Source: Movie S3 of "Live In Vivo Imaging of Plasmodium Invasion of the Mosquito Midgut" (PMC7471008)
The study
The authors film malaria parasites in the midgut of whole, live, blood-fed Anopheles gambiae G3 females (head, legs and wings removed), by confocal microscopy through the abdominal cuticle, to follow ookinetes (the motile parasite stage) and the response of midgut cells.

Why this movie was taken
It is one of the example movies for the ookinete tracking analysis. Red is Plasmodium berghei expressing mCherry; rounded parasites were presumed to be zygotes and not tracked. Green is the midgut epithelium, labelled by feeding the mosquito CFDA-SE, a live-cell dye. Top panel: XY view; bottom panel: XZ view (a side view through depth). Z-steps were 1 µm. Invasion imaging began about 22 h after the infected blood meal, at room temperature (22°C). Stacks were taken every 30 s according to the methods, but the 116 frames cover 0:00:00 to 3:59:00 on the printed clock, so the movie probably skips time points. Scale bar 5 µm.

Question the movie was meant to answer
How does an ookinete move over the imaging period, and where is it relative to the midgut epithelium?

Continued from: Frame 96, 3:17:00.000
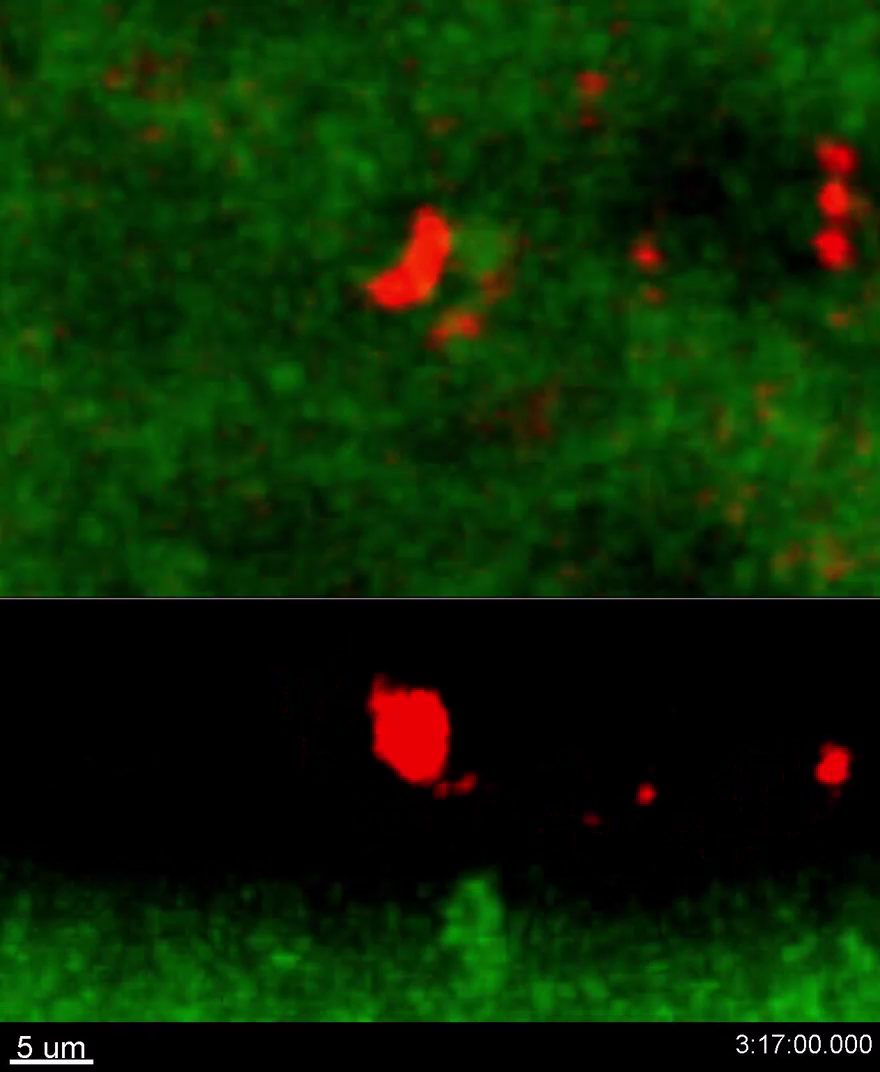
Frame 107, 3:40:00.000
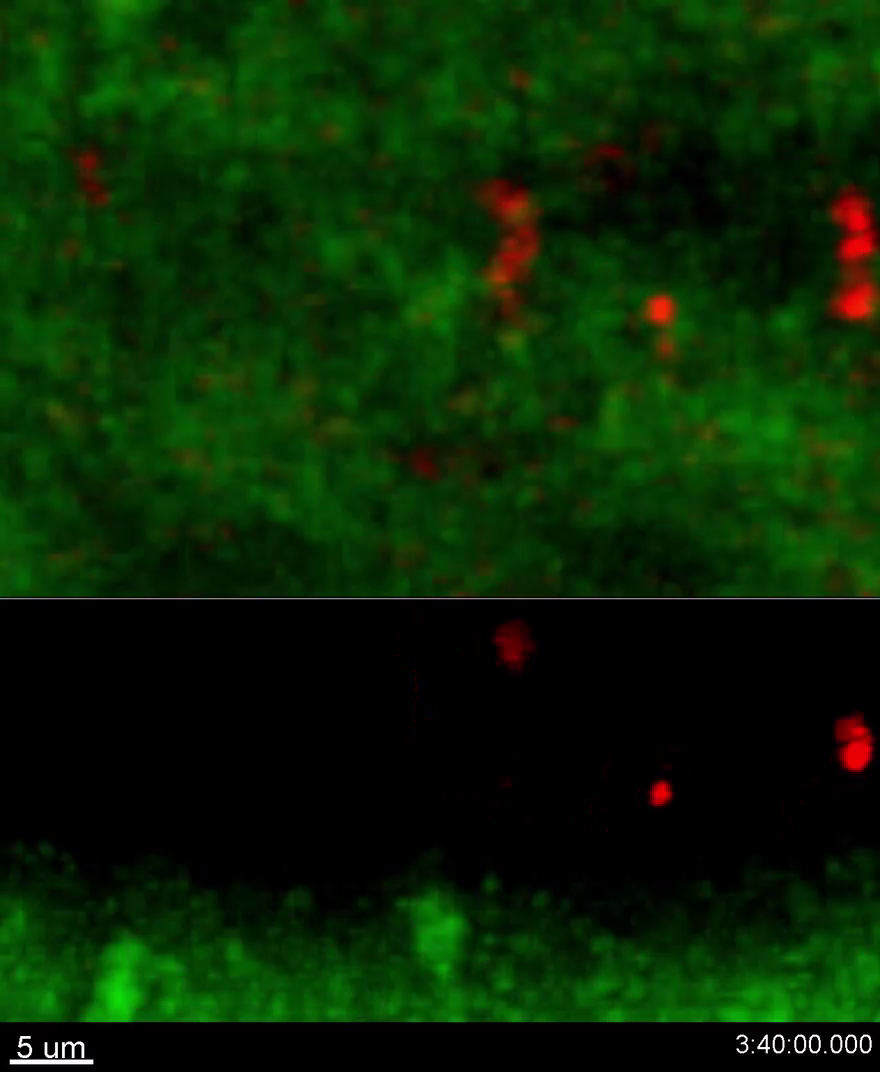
The ookinete climbs away from the gut wall and further into the lumen, the reverse of invasion. By 3:21:30 it stands on end, and it stays a tilted rod 6–9 µm tall until 3:31:30, with its lower end about 5 to 6 µm above the CFDA-SE layer. Then that end lifts roughly 4 µm by 3:36:00, while only a short, bright lower portion remains below faint wisps. By 3:40:00 a dim, curved body about 8 µm long lies nearly flat, some 12–13 µm above the epithelium and 6 µm along the wall.

If this is the same cell, it glided up its long axis and bent over, covering the last stretch at about 1.5 µm per minute. Luminal specks and the epithelium both move about 3 to 4 µm, at right angles to the parasite's travel or against it, so carriage cannot easily explain it. The body dims near the height at which its upper end had been bright up to 3:34:00, while lower specks stay bright, so height alone does not explain the fading; patchy, light-absorbing blood is a better candidate. The epithelium shows no breach.

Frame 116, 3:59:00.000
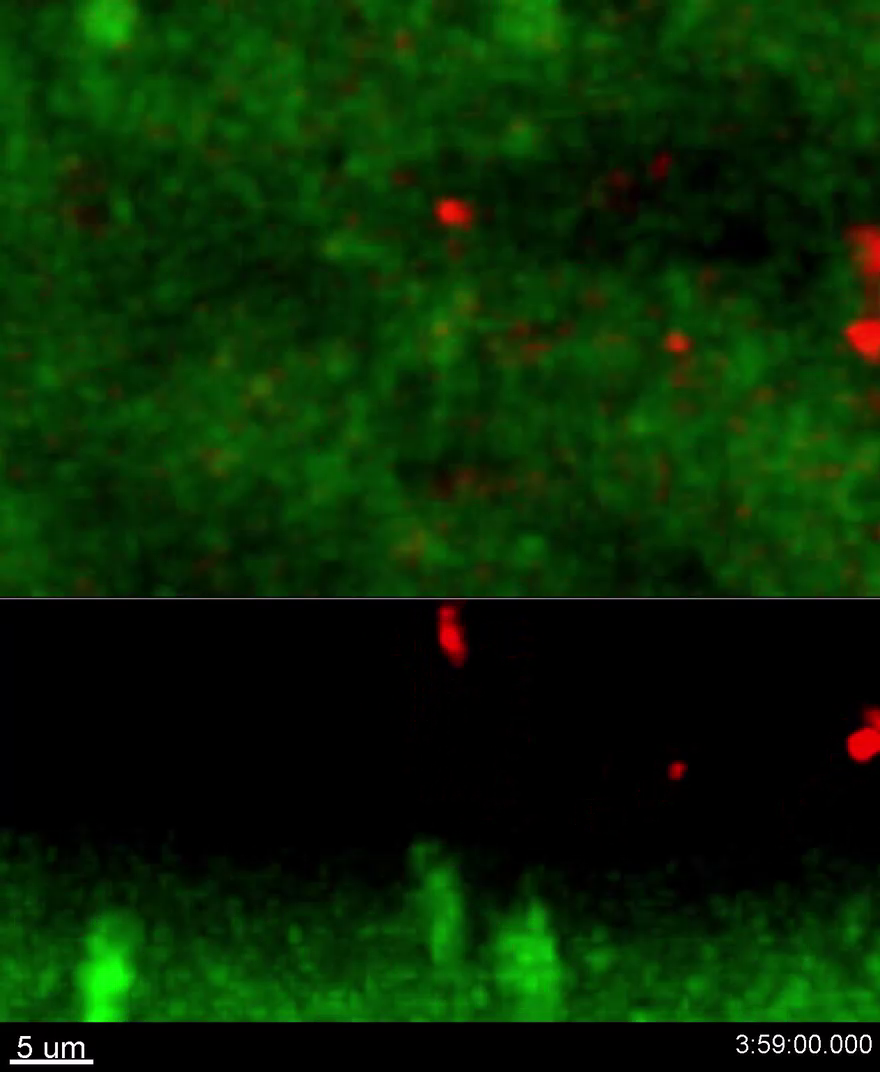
The ookinete ends the recording still outside the epithelium, after a short active turn and a dip. By 3:44:00 its bent body has glided and turned at about 1 µm per minute, and by 3:46:30 it stands on end roughly where its front had been. Its lower end drops nearly 3 µm, to about 8 µm above the CFDA-SE layer, then rises to about 11 µm by 3:59:00. It barely shifts sideways, while its upper part is cut off by the top of the imaged volume. Slow climbing would fit, but speed and shape can no longer be judged.

The ookinete's strong mCherry at 3:44:00, at nearly the height where it was dim four minutes before, again points to shifting, light-absorbing blood rather than depth as the reason it fades. A lower speck also fades and returns.

The second CFDA-SE patch probably entered with a small tissue shift, not as an invasion response. Over four hours, motility produced close approaches but no visible crossing.

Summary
A *Plasmodium* ookinete must glide out of the blood meal and cross the midgut epithelium to form an oocyst. Here, an mCherry ookinete stayed outside the CFDA-SE-labelled layer, in what is very probably the lumen. It made curved, mostly clockwise turns until about 0:34, then shifted with little turning, probably partly carried by unseen luminal material, and nearly stalled by 1:18. From about 1:29 to 2:06 it circled repeatedly at roughly 1–1.5 µm per minute, probably using its actin-myosin motor, in a loop tilted against the gut wall. Its lowest point came within about 1.5 µm of the epithelium several times between 1:35 and 1:54, without entry. At 2:08:30 it stood upright and climbed away; its signal flickered, and by 2:19 its body was no longer recognisable. A bent ookinete, probably the same cell, reappeared at a matching height from 2:31:30, faded and returned, then moved farther inward. At 3:59 its visible end lay about 11 µm from the epithelium, which showed no breach.

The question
The movie answers this partly. The ookinete alternates tight circling, slow displacement and upright climbing, and remains outside the epithelium whenever visible. Side views at 0:41:00 and 1:39:00 show its body clear of the CFDA-SE layer; 1:35:00 to 1:54:00 covers the closest approaches, 2:08:30 the retreat, and 3:59:00 the final separation. Because the side view sums the whole field, a visible gap there means that the cell is truly clear of the labelled layer. In the study's invasion movie, by contrast, an ookinete comes from the same dark side and its body ends up inside the labelled layer. Clockwise turning between 1:29 and 2:00 is the best evidence of active gliding.

Three things remain uncertain: how much displacement was carriage, whether one parasite was followed across the 2:19–2:31 gap, and how fast it really glided, since views two minutes apart give minimum speeds. Blood and peritrophic matrix are unlabelled, and a gap near one micron would be at the depth resolution.

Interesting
1. The ookinete turns clockwise repeatedly, even after a long near-stall. This could reflect built-in cell asymmetry: *P. berghei* ookinetes in gels follow left-handed helices and have a left-handed twisted shape (PMC4286792). A top view alone does not give handedness, and the wall may guide this cell. I am fairly confident of the direction, but not the cause, from one cell. Tracking many ookinetes in gels and guts, with known viewing orientation and apical-end labelling, would test it.

2. Circling resumes after the near-stall and repeatedly approaches the wall without entry, at a fraction of the roughly 7 µm per minute reported in an explanted midgut (PMC4286792). A barrier such as peritrophic matrix, or intermittent adhesion, might explain this; sparse sampling may explain part of the speed difference. Confidence is low. Labelling chitin, disrupting the matrix with chitinase, imaging adhesin mutants and filming every few seconds would help separate these.

3. The parasite's mCherry disappears and returns, including within two minutes by 3:17, while other specks remain visible. Shifting, light-absorbing blood or haem probably masks it, so lost signal need not mean death or invasion; haem aggregates occur within or near the peritrophic matrix in this mosquito (PMC4138372). Confidence is moderate for masking, lower for blood as the cause. Imaging red cells alongside a second, far-red parasite label, with a deeper volume, would test this.

